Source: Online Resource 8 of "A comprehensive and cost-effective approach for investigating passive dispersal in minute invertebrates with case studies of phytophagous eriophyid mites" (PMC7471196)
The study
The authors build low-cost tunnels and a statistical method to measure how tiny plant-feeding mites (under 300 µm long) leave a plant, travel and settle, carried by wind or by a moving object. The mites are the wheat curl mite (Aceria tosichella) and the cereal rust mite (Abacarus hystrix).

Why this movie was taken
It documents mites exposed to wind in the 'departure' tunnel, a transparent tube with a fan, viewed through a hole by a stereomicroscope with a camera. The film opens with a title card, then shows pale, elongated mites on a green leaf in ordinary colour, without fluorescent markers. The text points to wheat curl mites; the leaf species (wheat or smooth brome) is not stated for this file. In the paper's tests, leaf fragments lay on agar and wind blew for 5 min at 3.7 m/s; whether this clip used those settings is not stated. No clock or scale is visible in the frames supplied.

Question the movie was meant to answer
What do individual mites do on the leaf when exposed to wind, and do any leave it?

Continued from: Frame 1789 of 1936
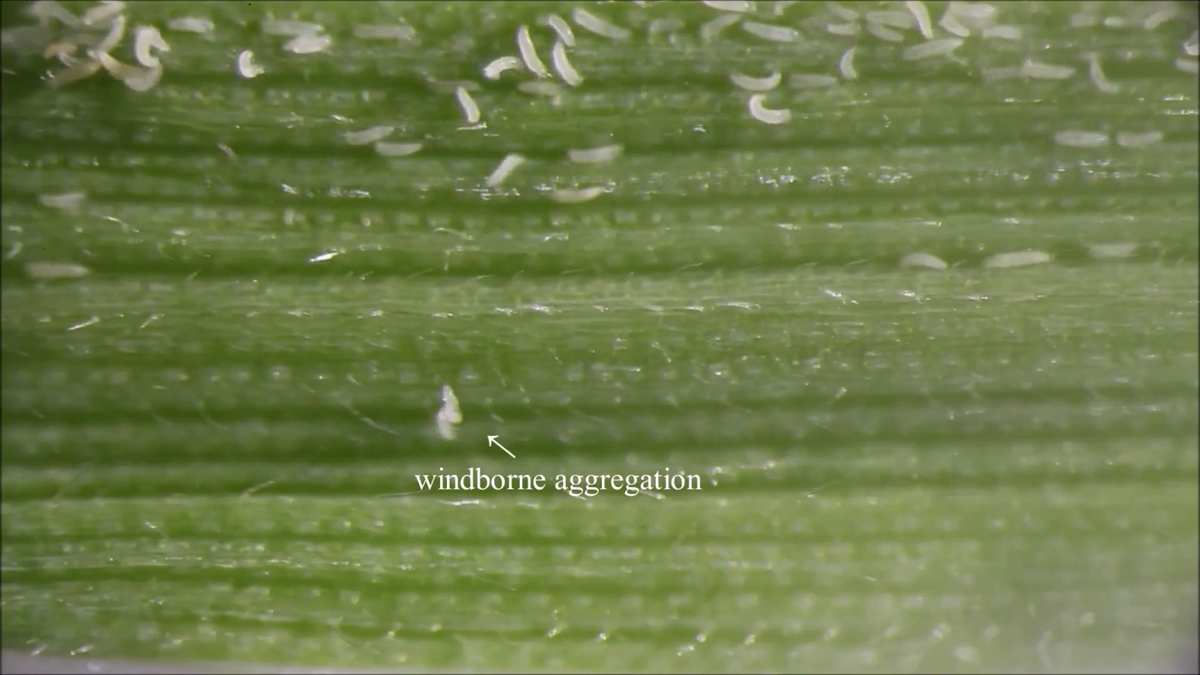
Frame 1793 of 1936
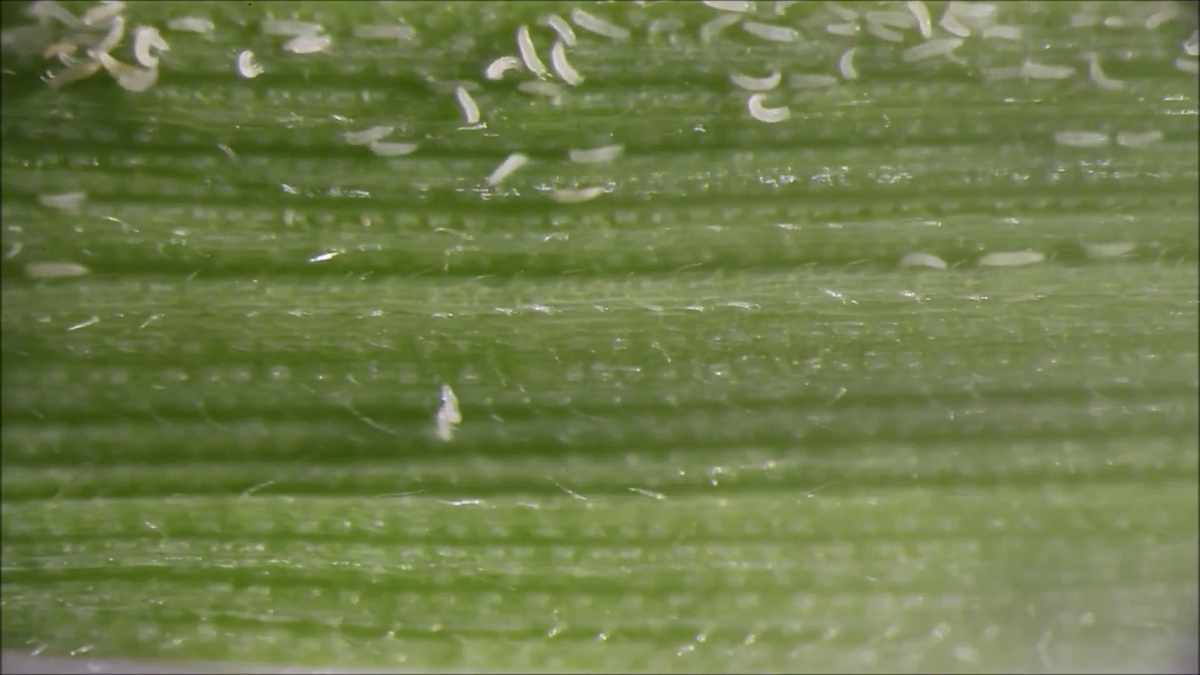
The landed bundle keeps its place and upright, knotted outline over these four frames, so its mites neither separate nor take off again. The "windborne aggregation" label disappears, but this is only a caption ending, not a change in the animals. The group has probably regained some footholds or is caught on leaf hairs. The frames cannot tell these apart, nor show whether its earlier trip was a true flight or a tumble across the ridges.

Meanwhile, the two mites in file on the far groove each creep a fraction of a body length the same way, and one near the crowd slides slightly along its groove past a stationary neighbour. Most others, including the splayed members of the large clump, hardly move. Such small, uneven steps fit walking by individual mites, and no departure from the leaf is visible.

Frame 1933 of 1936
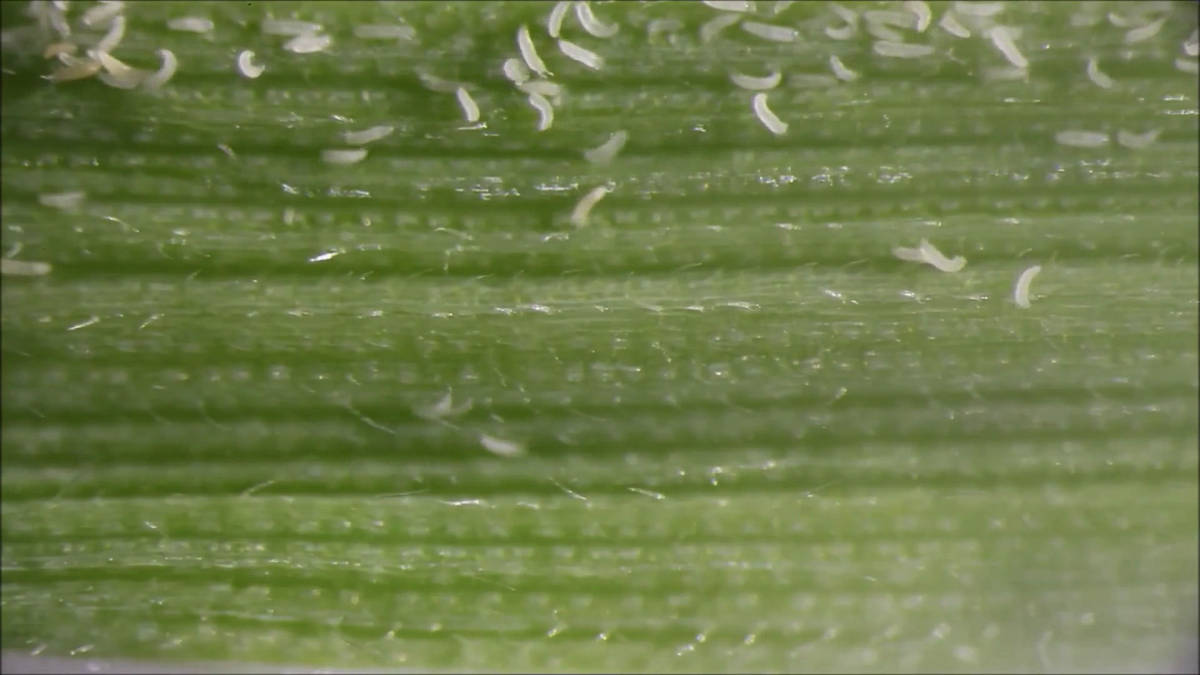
The windborne bundle is coming apart by walking, so the joint flight has not kept its mites together. One mite bends out from the foot of the knot, stretches away slowly and ends about a body length off, alone along a groove. It is therefore alive and has leaf footholds. The rest opens into a fork and then looks small and faint as its shadow shrinks and closes in on it, so these mites are probably settling onto the leaf, though an unseen loss is possible.

New contacts form meanwhile. On the far groove, one of two walkers in file runs onto a stationary mite and overlaps it, while the second bends across the ridge; this favours grooves channelling mites into one another. Another walker climbs across grooves to rejoin the crowd. The mite labelled "standing up" earlier stretches out and then shortens again beside its upright neighbour, still holding on.

At the end, most mites remain. Wind has displaced one group, which stayed on the leaf, and two single mites disappeared abruptly: the one labelled "blown away" and the walker lost just before frame 1569. Neither flight was seen.

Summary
The mites' fate in wind depends on drag, foothold and contact with neighbours. Flat, groove-aligned animals mostly stay put, including one labelled "feeding" (frame 605), probably in slow air near the leaf. Others walk, turn and meet, travelling in opposite directions along the same grooves, so legs rather than wind set most paths. One edge mite labelled "blown away" vanishes between 345 and 349; frames 405–525 replay frames 281–401, so that loss is shown twice. Mites then form and break contacts: a chain at 845 is gone by 1001, and one mite apparently carries another across frames 1257–1501, still joined as they leave view. A single walker disappears from open blade between 1561 and 1565. Between 1621 and 1629 a tightened bundle breaks from the large clump and is stopped roughly eight body lengths away, held above the blade at first, while other members hold on. It settles, and by 1933 one mite walks out of it. Grip is therefore lost suddenly but can be regained. No clock is shown, so rates are unknown.

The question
The movie answers partly. Under wind, mites stay flat, walk, turn, apparently raise themselves, climb on one another and form clumps (frames 265–1501). Two single mites probably leave: the edge mite labelled "blown away" (345–349), for which a short walk out of view is possible, and the unlabelled walker (1561–1565), which was too far inside the view to have walked out. Neither flight or landing was seen. Wind clearly displaces a group (1621–1629), but it stays on the same leaf (1789–1933), so the caption "collective dispersal event" (1573) describes joint detachment, not a demonstrated departure. The lost single mites had been walking or probably walking, while the mite labelled "standing up" shortens at about 1050, lies out and shortens again, and never leaves. Nor do the frames show that mites gather in order to disperse: most contacts dissolve, and there is no windless control, wind-speed readout or count of departures. In other work, wheat curl mites in wind walked less and stood erect more, but only about 4% of them, and did not form significantly more chains [PMC5478656]; dispersal succeeded with wind and not in the control [PMC8604871], and mites arrived on new plants in small joined groups [PMC8752673].

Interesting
First, the clump splits rather than leaving whole (1621–1629). Mites may grip one another more firmly than the leaf, so a few failed footholds release many. Detachment is clear; the cause is a guess. High-speed side views and pull-off force measurements for single and piled mites would test it. A side view would also show what first held the bundle above the blade.

Second, one mite appears to ride on another for several body lengths (1257–1501). This could be incidental clinging, social contact or a way to reach faster air. Joint travel is fairly certain, its function unknown. Comparing how often pairs form and how long they last with and without wind, and at different densities, would help.

Third, darker, tan bodies stay at the base of the large clump, visible from 465 and again at 1001, 1573 and 1933, while paler mites come and go; the bundle's departure exposes one that it had covered (1625). They may be dead, moulting or ageing, and might seed or anchor clumps. Their persistence is likely, their role very uncertain. Examining them by electron microscopy, then removing or adding such bodies and scoring clump formation, would test this.

